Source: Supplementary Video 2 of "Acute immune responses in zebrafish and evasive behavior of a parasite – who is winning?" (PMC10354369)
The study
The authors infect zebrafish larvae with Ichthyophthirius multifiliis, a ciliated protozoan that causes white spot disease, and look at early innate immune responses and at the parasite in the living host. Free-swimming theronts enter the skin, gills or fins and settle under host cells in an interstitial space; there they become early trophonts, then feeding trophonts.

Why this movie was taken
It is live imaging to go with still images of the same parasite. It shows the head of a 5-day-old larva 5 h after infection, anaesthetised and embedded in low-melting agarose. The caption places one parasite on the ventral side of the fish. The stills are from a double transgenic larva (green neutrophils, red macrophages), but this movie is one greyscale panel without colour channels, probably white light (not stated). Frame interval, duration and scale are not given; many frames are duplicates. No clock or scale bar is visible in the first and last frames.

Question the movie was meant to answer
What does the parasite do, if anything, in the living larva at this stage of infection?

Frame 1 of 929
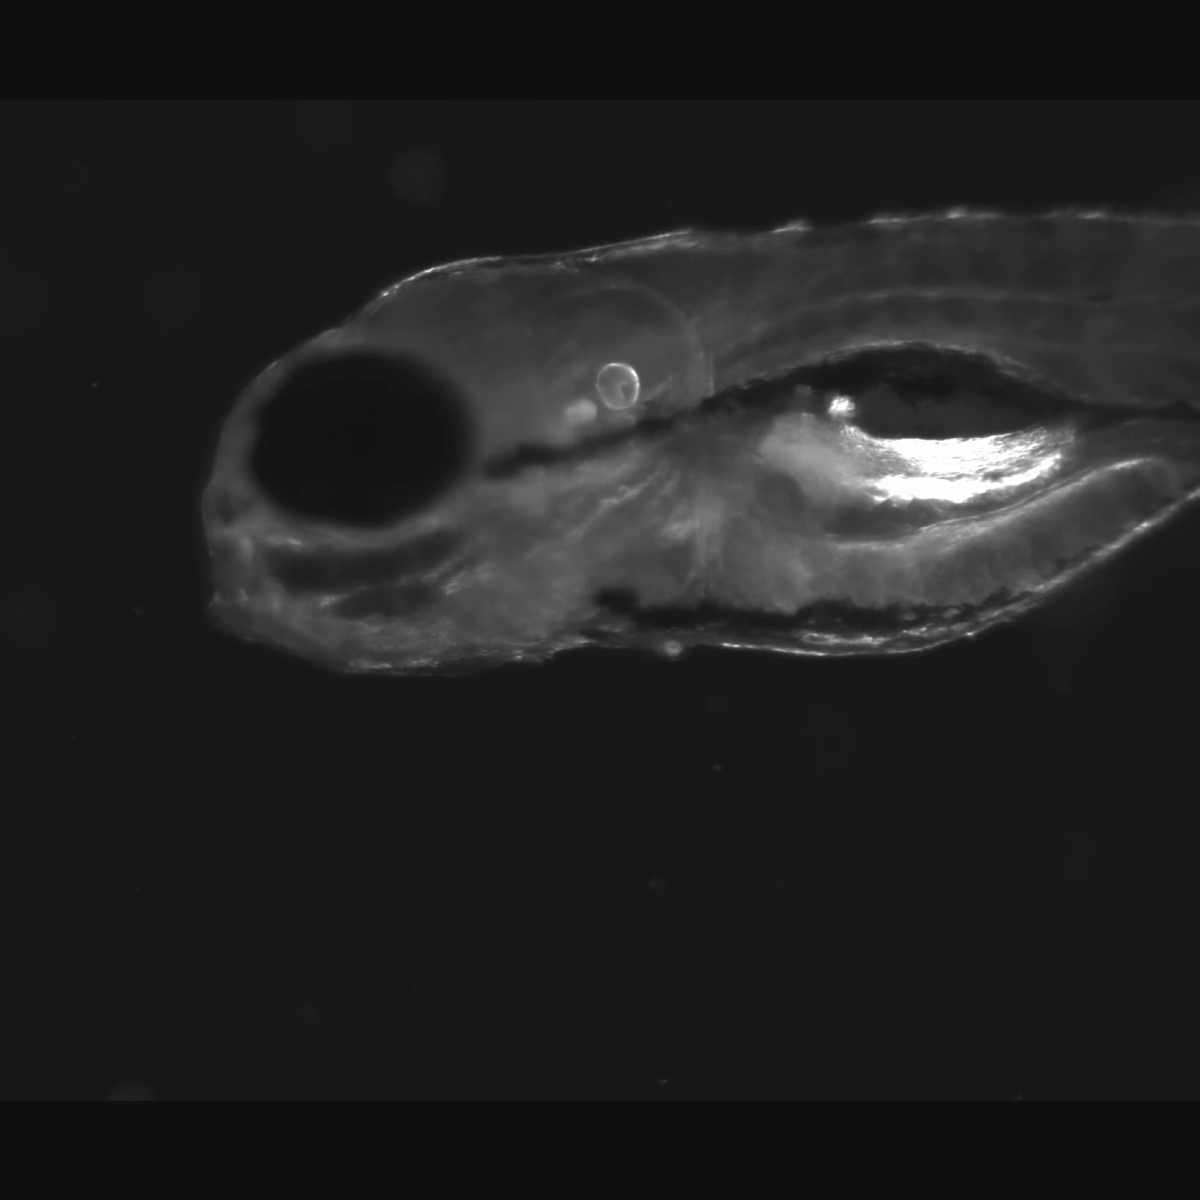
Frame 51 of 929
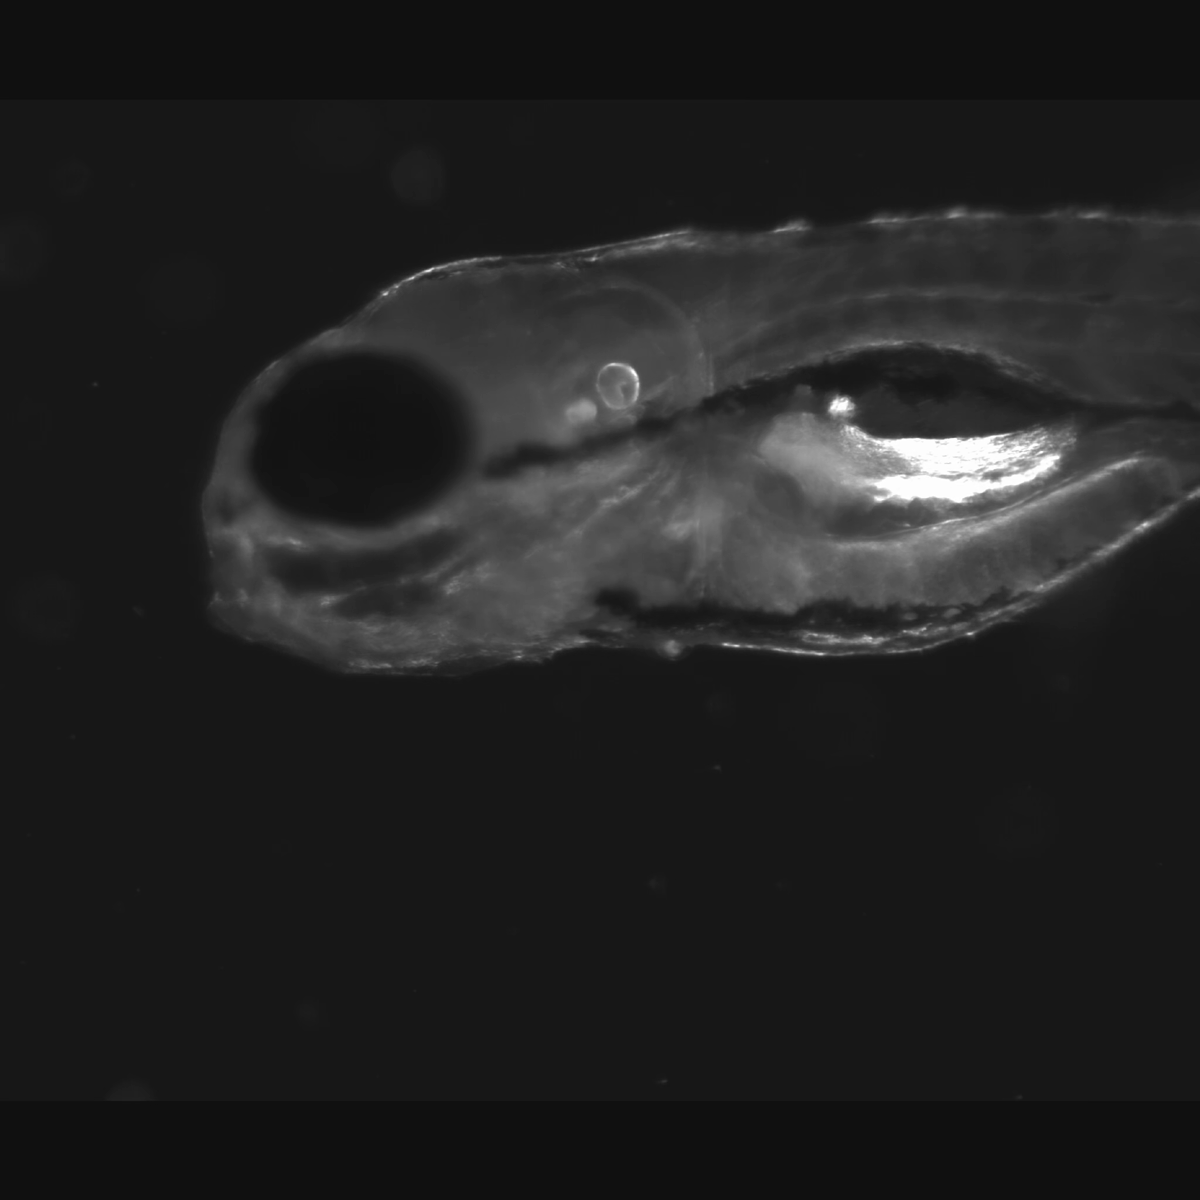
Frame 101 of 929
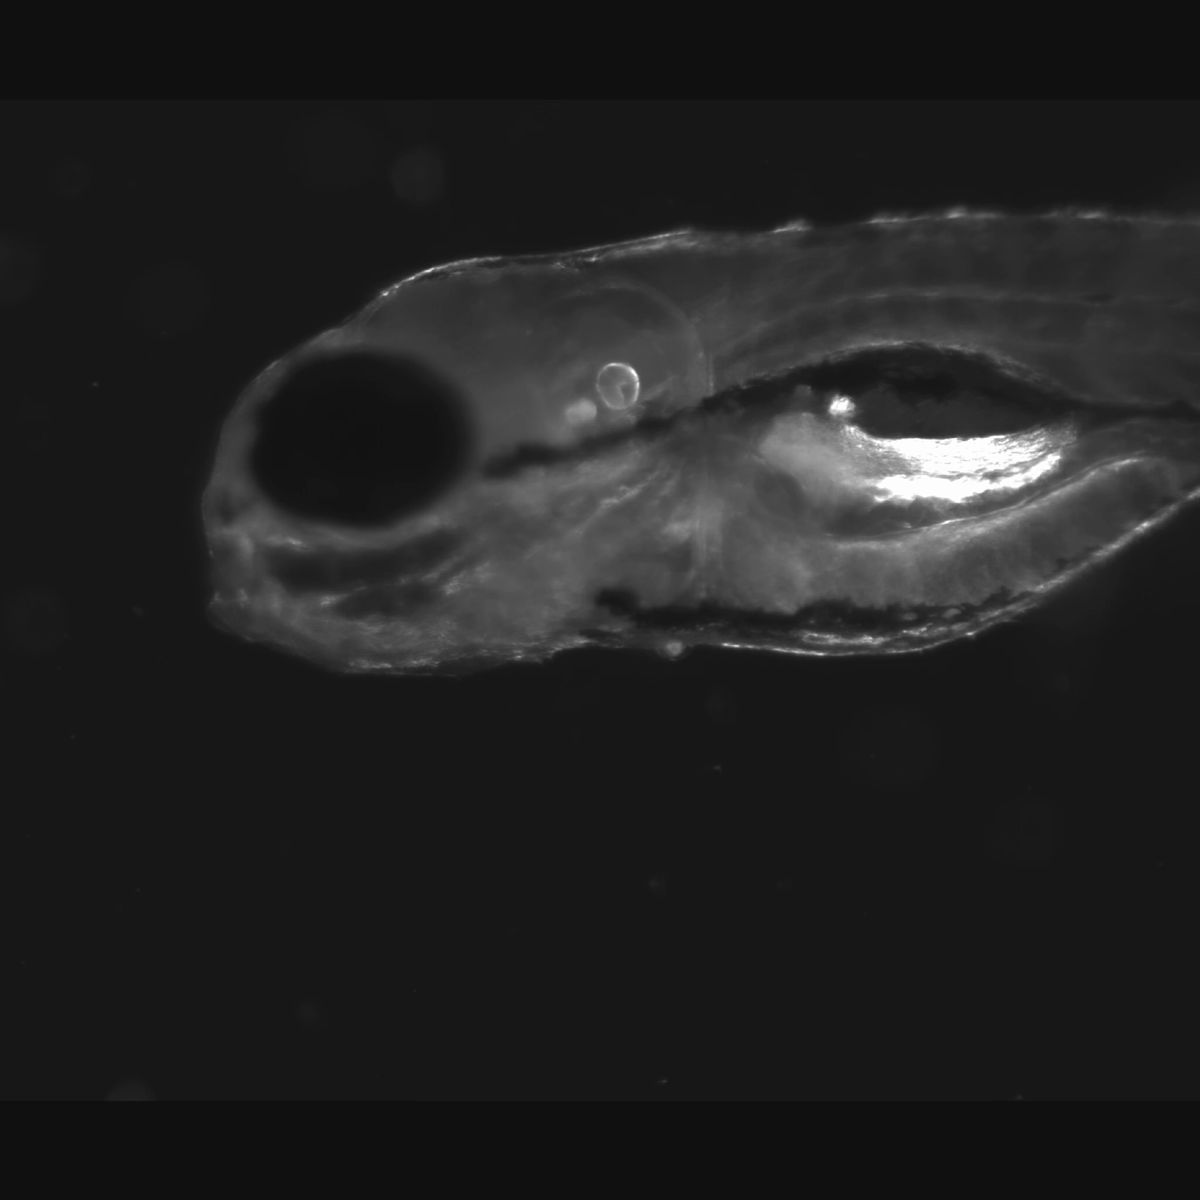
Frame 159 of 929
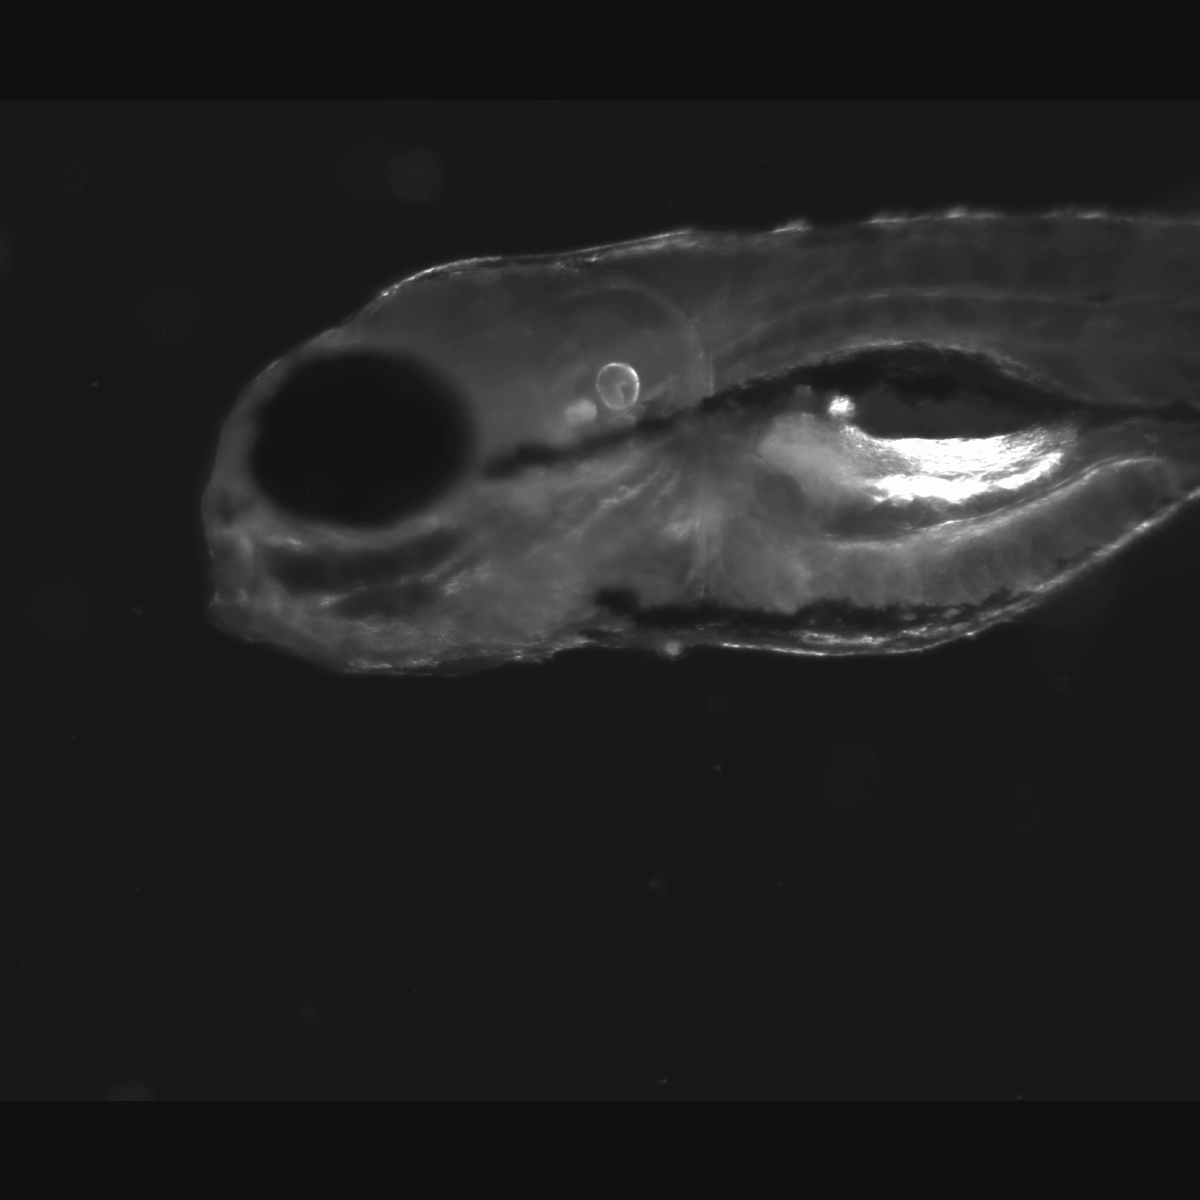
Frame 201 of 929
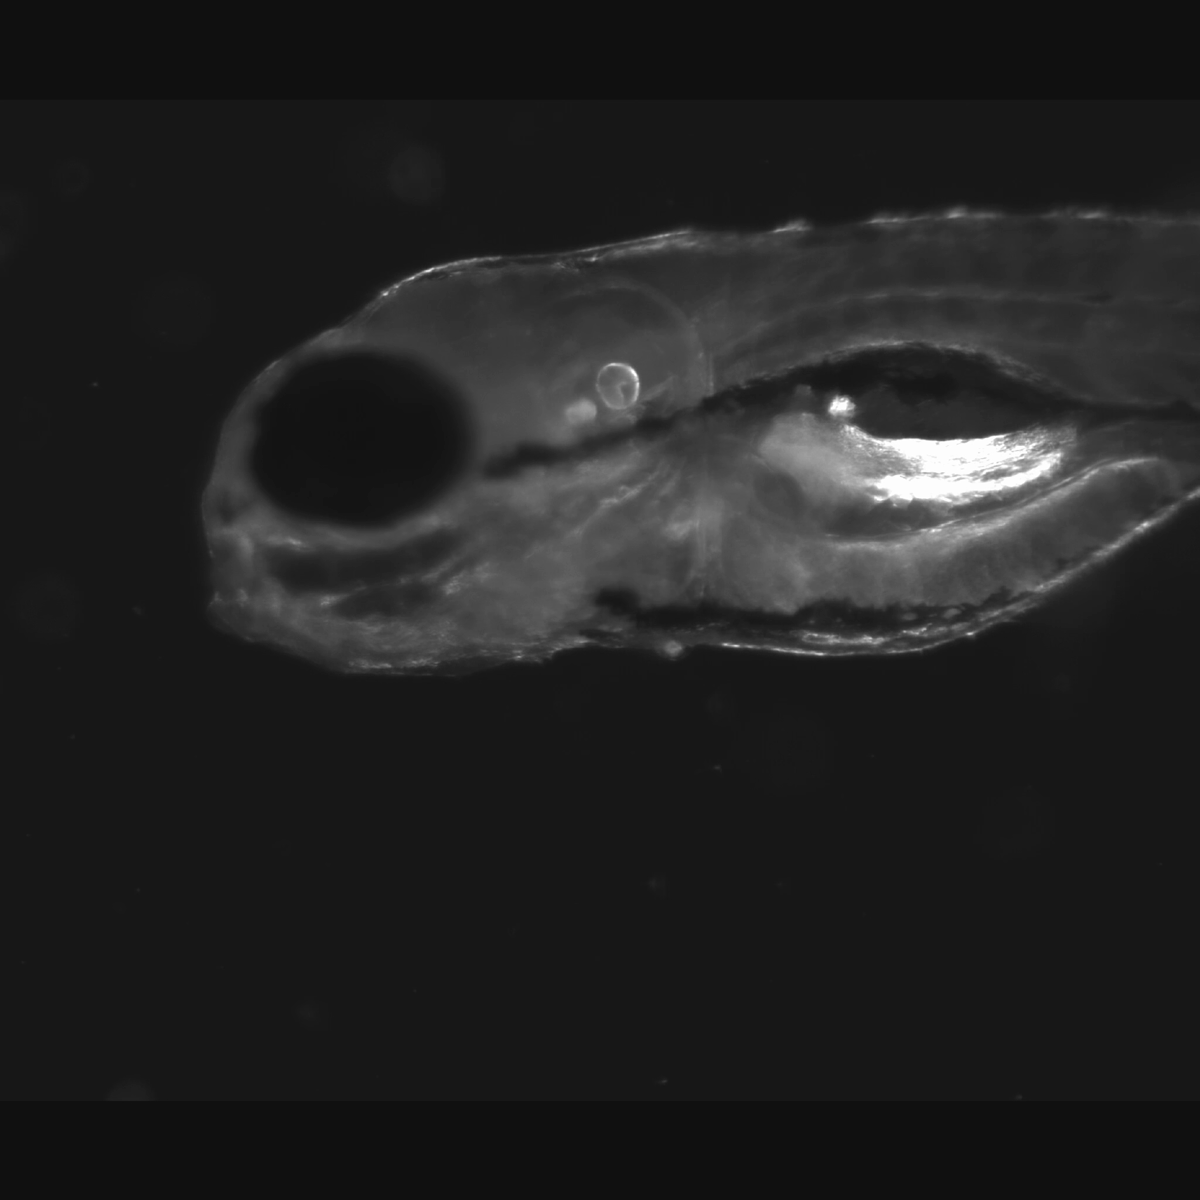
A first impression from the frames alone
The parasite reverses its turning direction several times, often after a pause. Seen: patches inside the body circle about a nearly fixed centre. They reverse near frames 60, 200-240 and 365, then change mode near 455, with near-stops before at least two of the reversals. The heartbeat is much faster and the gut waves do not share this timing, so the host is unlikely to be turning it. Established: ciliates can reverse their ciliary power stroke, and trophonts are reported to rotate in their epidermal enclosure. Inference: at 5 h the cell makes bouts of turning with active control of direction, perhaps triggered by contact with the pocket wall. The background predicts activity but not alternating direction.

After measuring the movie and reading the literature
Skin parasite stops, then spins back
One white-spot parasite filmed in the skin of a living fish larva changes its apparent turning direction several times; at one of its three clear changes it slows nearly to a halt and turns back through the same views, while another looks more like the cell rolling over.

The limits come first. This is one parasite, cilia cannot be seen, and nothing here tests what makes it turn. Of three clear direction changes, one is shown to be a true stop and return.

Ichthyophthirius is a ciliate that lives in a pocket in fish skin. The source paper says of this movie that the parasite rotates, and proposes that rotation keeps immune cells off; it does not mention direction in the passages read. The first reader saw the direction change. The pixels agree. Unwrapped around the body's centre, the bright patches form slanted bands whose slope flips: clockwise to about frame 60, anticlockwise to about 200, clockwise to 365, anticlockwise to about 440, weak and mixed turning to 650, then clockwise. Inner and outer parts turn the same way in 95% of steps, and three host patches show no such turning. The heart beats through the pauses, so these are not repeated frames. The heart is not mirrored at 367, so the film was not spliced backward.

An apparent reversal could also be a spinning cell rolling over. A stop with return shows a near-halt and then the same views in backward order. Frame 367 does this, with the best mirrored match in the whole movie (0.83) and little change; none of 300 simulated roll-overs, slowed or not, did both. The match fades for longer lags. Frame 61 follows a near-halt, but a slowed roll-over fits it too. Frame 207 shows fast change and no return, so rolling fits better; part of its image sequence recurs about 260 frames later. Nine weaker sign changes show no convincing return.

Turning is not locked to the heartbeat. One belly-motion measure does correlate with turning (r=0.61), though not clearly once six tests are allowed for (p=0.088); gut movement is not excluded.

In Video 3, one of three parasites swings back and forth by about 50 degrees. Video 1 is too slow to test.

Ciliary reversal is a reasonable inference: trapped Paramecium reverses its beat (PMC4052044). Recoil from the pocket wall remains possible. Frame interval is unknown, so no speeds in seconds are given.

I found no report of reversing trophonts, but could not read the older descriptive papers. This is a modest, real finding: a known ciliate ability, apparently not described in this setting. Fast, magnified imaging of cilia and cell poles through many reversals would settle the cause.

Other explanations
1. A steadily spinning cell tilts through the image plane. Against at 367 (0 of 300 simulated rolls match); not excluded at 61 if the spin also slows; favoured at 207. As the sole explanation of all three: about 10%. Limit: idealised textured spheres.
2. Host drives it. Heartbeat: coherence 0.09 at heart frequency, median 0.11. Skin drift negligible. Gut: against my reading, the rate of change of belly component 2 (third of the components numbered from 0) correlates with turning at r=0.61 (single p<0.001) and component 1 at r=0.55 (p=0.054) in phase-randomised surrogates; for the largest of 6 tests p=0.088. Suggestive, not excluded; the belly traces are slow trends with few independent bouts. About 10%.
3. Repeated or reversed frames. Now tested: a splice played backward at 367 would mirror the heart too, but its mirrored correlation is 0.25, below the movie's 95th percentile (0.31). Slow background blobs do mirror at 367 (0.81), but reach 0.85-0.95 elsewhere, so they do not discriminate. About 1%.
4. Streaming inside a still cell: ring agreement argues against, not strictly excluded. About 5%.
5. Catching on and recoiling from the pocket wall with no change of ciliary stroke: open. Backward turning of about 200 deg or more is long for recoil. About 15%.

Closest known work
Nearest opened on the same system: PMC10354369, same movie, reports rotation only. It cites Jorgensen 2016b (trophonts continuously rotate and move around), Dehai 2000 and Dickerson & Dawe 1995; I could not read these, and they may describe reversals.
PMC7507210 (opened): 'continuously rotating ciliate in its epidermal enclosure'; no direction in the passages.
Nearest opened on mechanism: PMC4052044 (passages): Paramecium in a dead-end capillary makes short and long bouts of backward swimming, with Ca2+ current reversing the beat; free-living and translational.
PMC4541324 (passages): confined Paramecium turns abruptly and often.
PMC3341644 (passages): I. multifiliis calcium-related and voltage-gated channel families; capacity only.
PMC3657412 (abstract only): Tetrahymena ciliary reversal makes cells jerk, circle or spin.
PMC10411306 and PMC5662878 (passages): no rotation direction.
Left as new: evidence of one stop-and-return of the spin, and one probable roll-over, in a trophont inside a living host.

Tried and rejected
Three-axis optical flow was poor on tilt axes (synthetic slopes 0.12-0.19; real R2 0.09), so only its z sign was used. Maximum-over-rotation matching was too permissive (distant pairs: 95% at 0.82), so retrace uses unrotated images. Translation flow did not separate rolls from stops. The first simulation used only constant-spin flips; harsher slowed flips weakened the case at 61. The first circular-shift gut test was replaced by surrogates. Pauses as duplicates, heart locking and backward splicing: rejected. Eight searches found no report of reversing trophonts; they cover open papers only.

